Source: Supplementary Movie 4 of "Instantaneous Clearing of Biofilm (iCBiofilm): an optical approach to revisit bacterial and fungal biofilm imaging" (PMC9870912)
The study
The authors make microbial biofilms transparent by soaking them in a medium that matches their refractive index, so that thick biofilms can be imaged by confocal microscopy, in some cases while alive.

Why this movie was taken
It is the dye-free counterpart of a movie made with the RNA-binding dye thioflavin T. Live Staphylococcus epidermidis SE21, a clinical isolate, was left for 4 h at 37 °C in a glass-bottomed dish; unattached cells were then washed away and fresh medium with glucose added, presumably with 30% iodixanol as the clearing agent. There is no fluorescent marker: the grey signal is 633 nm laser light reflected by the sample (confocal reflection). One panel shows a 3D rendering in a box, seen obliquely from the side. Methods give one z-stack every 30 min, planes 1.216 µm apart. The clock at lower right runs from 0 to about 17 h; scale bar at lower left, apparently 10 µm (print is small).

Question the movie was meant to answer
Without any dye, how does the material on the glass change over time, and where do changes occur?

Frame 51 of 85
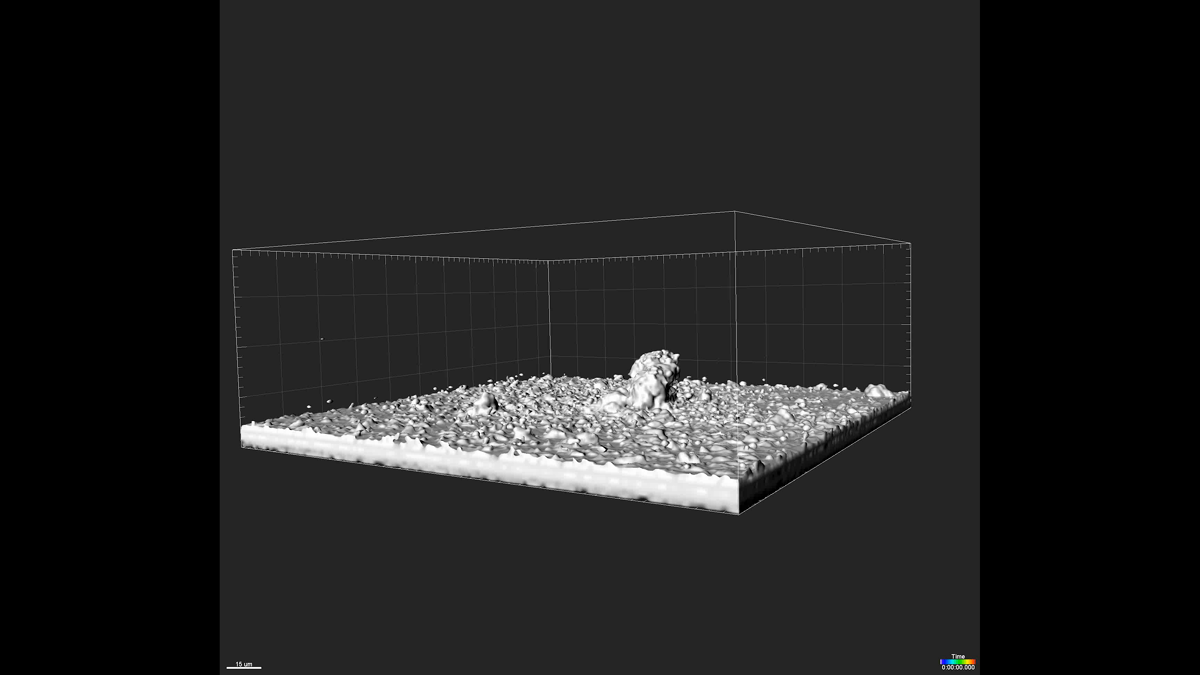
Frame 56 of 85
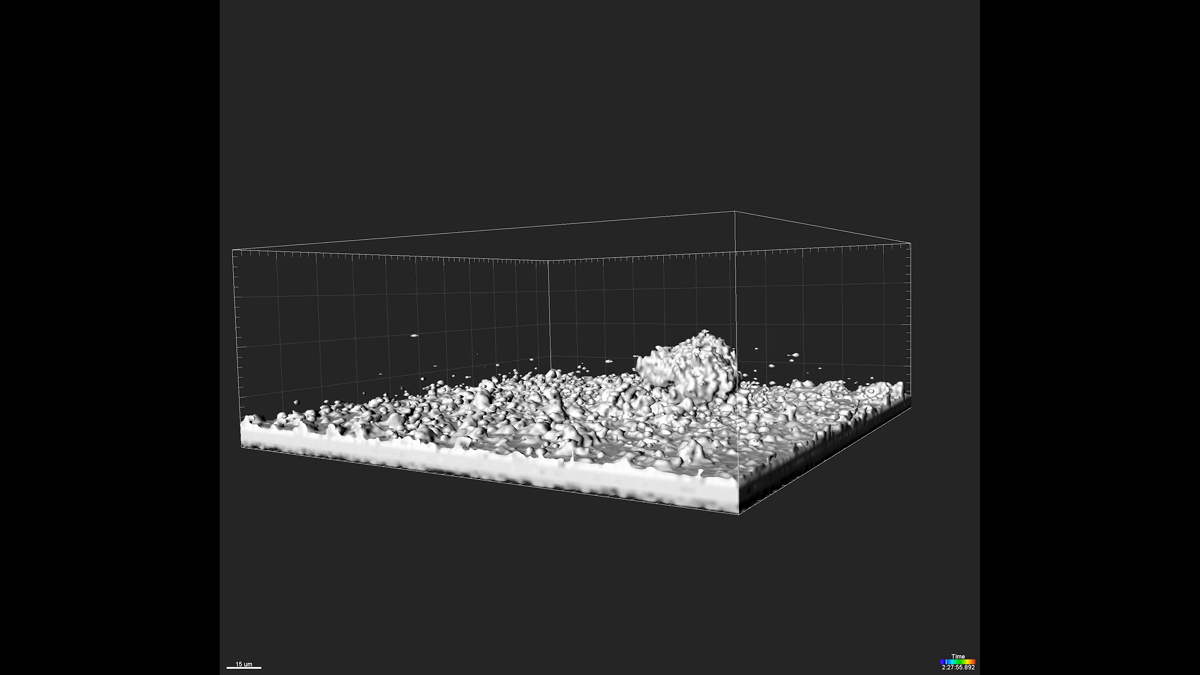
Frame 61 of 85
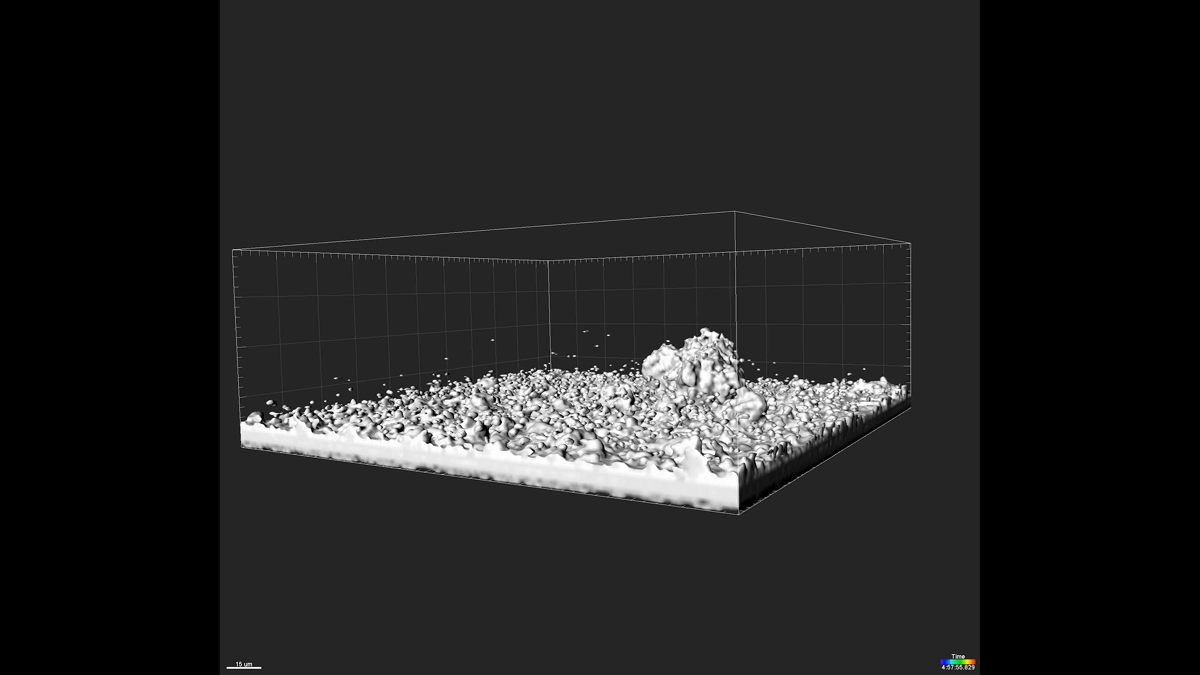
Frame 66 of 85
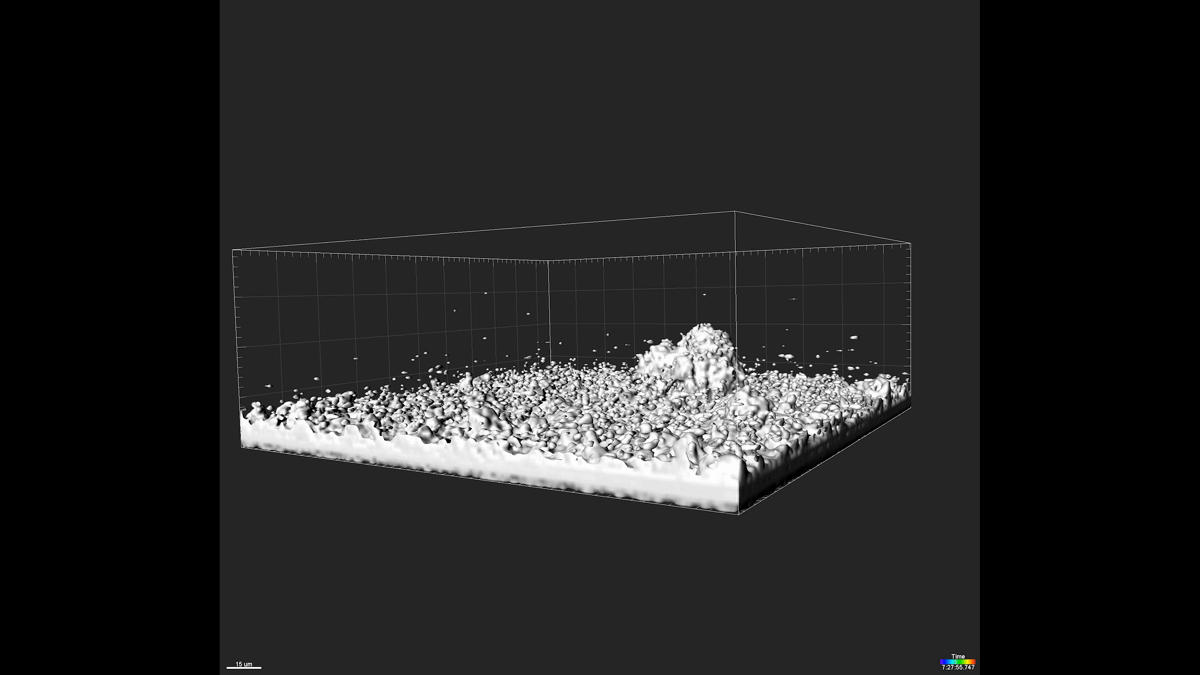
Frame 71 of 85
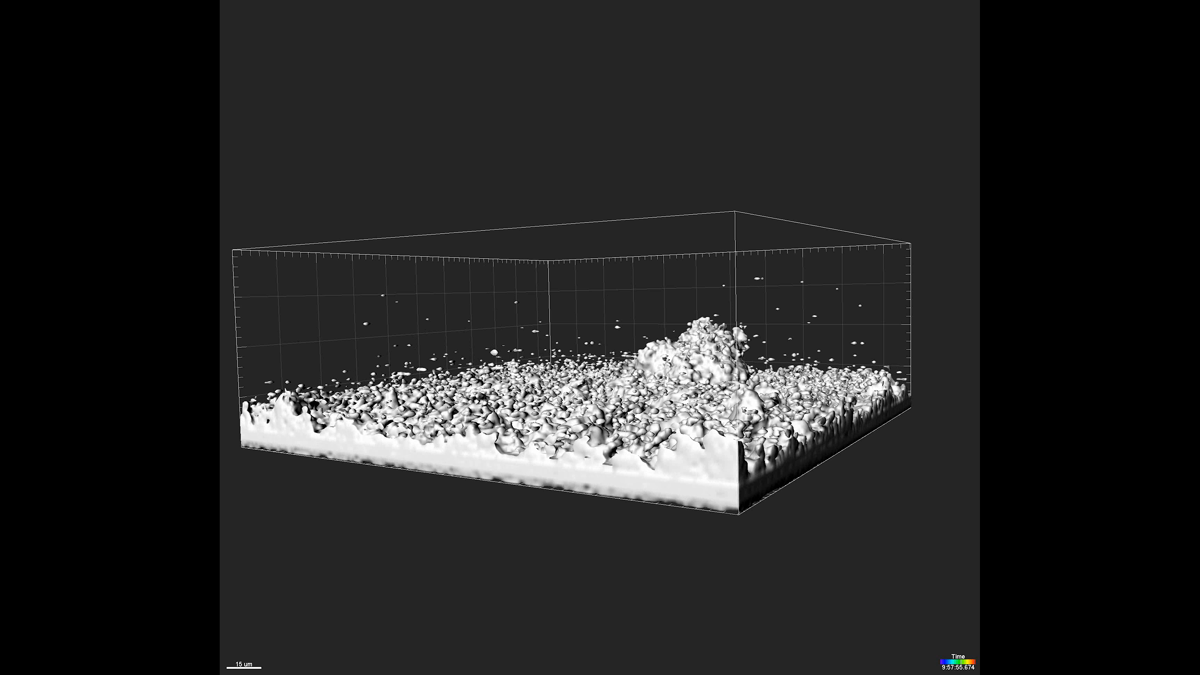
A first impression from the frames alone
A whole cohesive aggregate moves across the glass and is rebuilt from a narrow tower into a broad two-lobed mass within about 2 h. Seen: between 0 and 2 h the narrow, top-heavy tower shifts along the glass, roughly doubles in width and gains height, while other mounds keep their places. At frame 54 a flat break crosses it, as expected if it moved during the z-scan. From frame 55 the position is fixed. Known: the species is non-motile, so the movement must be passive or driven by growth. Inference: cell-cell cohesion exceeded adhesion to the glass, and the aggregate then became anchored. The change from mobile to fixed may mark when matrix or the surrounding carpet locks the foot in place. Toppling, rolling, or merging with the neighbouring small mound or an arriving clump could all contribute.

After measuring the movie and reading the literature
One bacterial clump shifts, swells, then holds still
In one movie, one tall clump of non-swimming bacteria leaned or shifted sideways by roughly half its width or more while it swelled, then stayed put; five other clumps of the same strain did not move, and the cause is untested.

This is one event in one clump. The test that would settle it, faster stacks with markers inside the clump, cannot be run on a rendered movie, and the movement did not repeat: four clumps of the same strain in Movie 3 and one tower in Movie 5 kept their places.

A tall clump of Staphylococcus epidermidis SE21 stands on the glass at frame 51. Over about two hours its outline widens from 45 to 101 pixels, its top rises about 9 um and its centre moves 36 pixels to the right; the centre then holds within a few pixels for three hours. The scale bar reads 15 um, not 10.

How far it moved is less sure than this suggests, because the centre mixes movement with swelling. The trailing edge is the safer measure: 22 pixels by frame 54, half the starting width, or about 8 um after subtracting the shift of a mound at the right. Carpet is then seen where the foot had stood. Against this, the trailing edge returns left when a second lobe appears at frame 55, foot positions mapped to the floor are erratic, and a front bump and a front carpet patch also hint at a rightward shift. The left mound does not follow, so drift is probably a minor part. A flat break crosses the clump in frame 54, with no matching change in the carpet, as expected if it slipped or slumped during the scan.

The swelling is partly ordinary. A crude volume proxy doubles every 47 minutes for 1.5 h, near the cell doubling times in Fig. 2e. Yet Movie 5's tower gained only about 26% in area over 2.5 h, and this clump nearly stopped growing after frame 56. Fusion with the small mound beside it, which is no longer separate by frame 54, or an arriving clump may therefore contribute.

The best reading is passive leaning, slumping or sliding with growth and perhaps fusion. The dense medium, in which bacteria do not sediment, could help, but this is untested. That matrix or carpet then locked the foot is also untested.

The passages read in the paper do not mention the movement; only Fig. 2 and passages of the supplement were opened. Passive rolling of staphylococcal clumps under flow is known. What remains new is a single unrepeated case without imposed flow.

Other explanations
1. Arrival of, or fusion with, a clump from the fluid (25%). For: left lobe appears between frames 54 and 55; growth is faster than in Movie 5's tower; in Movie 5 a clump is high in the box at frame 63 and another is on the glass from frame 64 (identity not shown). Against: outline, top and centre change smoothly over 51-54, so full replacement is unlikely.
2. Asymmetric growth in place (15%). For: area gain near the cell doubling rate. Against: trailing edge moves right through 54, foot site vacated, break at 54, slow growth in Movie 5.
3. Stage drift or rendering as the main cause (10%). For: right mound, a front bump and a front carpet patch shift the same way; 5-7 px is about a third of the trailing-edge shift, and the carpet patch's weak matches would sum to 16 px. Against: left mound does not follow, right mound's left edge is steady, and drift cannot double the width.
4. Active motility: excluded by established knowledge of staphylococci.

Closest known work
Nearest opened: PMC6637047 (passages): S. aureus towers under flow detach, and smaller structures shed cells and roll downstream. Same: staphylococcal clumps moved passively along a wall. Differs: imposed shear, another species, departure rather than a short shift and arrest. What is left as new: one S. epidermidis clump shifting without imposed flow, then stopping.
PMC1082509 (Rupp et al. 2005, rolling migration of S. aureus biofilm): tried, not in the open collection; known only as a citation in PMC6637047, probably closer still.
PMC8481357 (passages): F. johnsoniae microcolonies migrate, merge, grow and stop; driven by gliding motility.
PMC8388712 (passages): S. aureus biofilms from preformed aggregates; no movement in the passages read.
PMC5582871 (passages): because of iodixanol's high density, cell plates were incubated upside down.

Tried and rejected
Plan-view unwarping and carpet registration: smeared, weak lock, 52->53 failed, so drift is only loosely bounded. My earlier limit of 'a fifth' compared drift with the leading edge and is withdrawn: against the trailing edge it is about a third. A first camera fit gave no output. A first silhouette merged with the carpet and was redone above row 374. Foot positions on the floor are too noisy for a distance or speed, so 'one whole clump width' is withdrawn. A stack-wide glitch at frame 54 is disfavoured, not excluded. Movie 3 clumps were tracked in fixed windows and by template matching (steps at most 5 px, r 0.78-0.99); their growth was not measured.

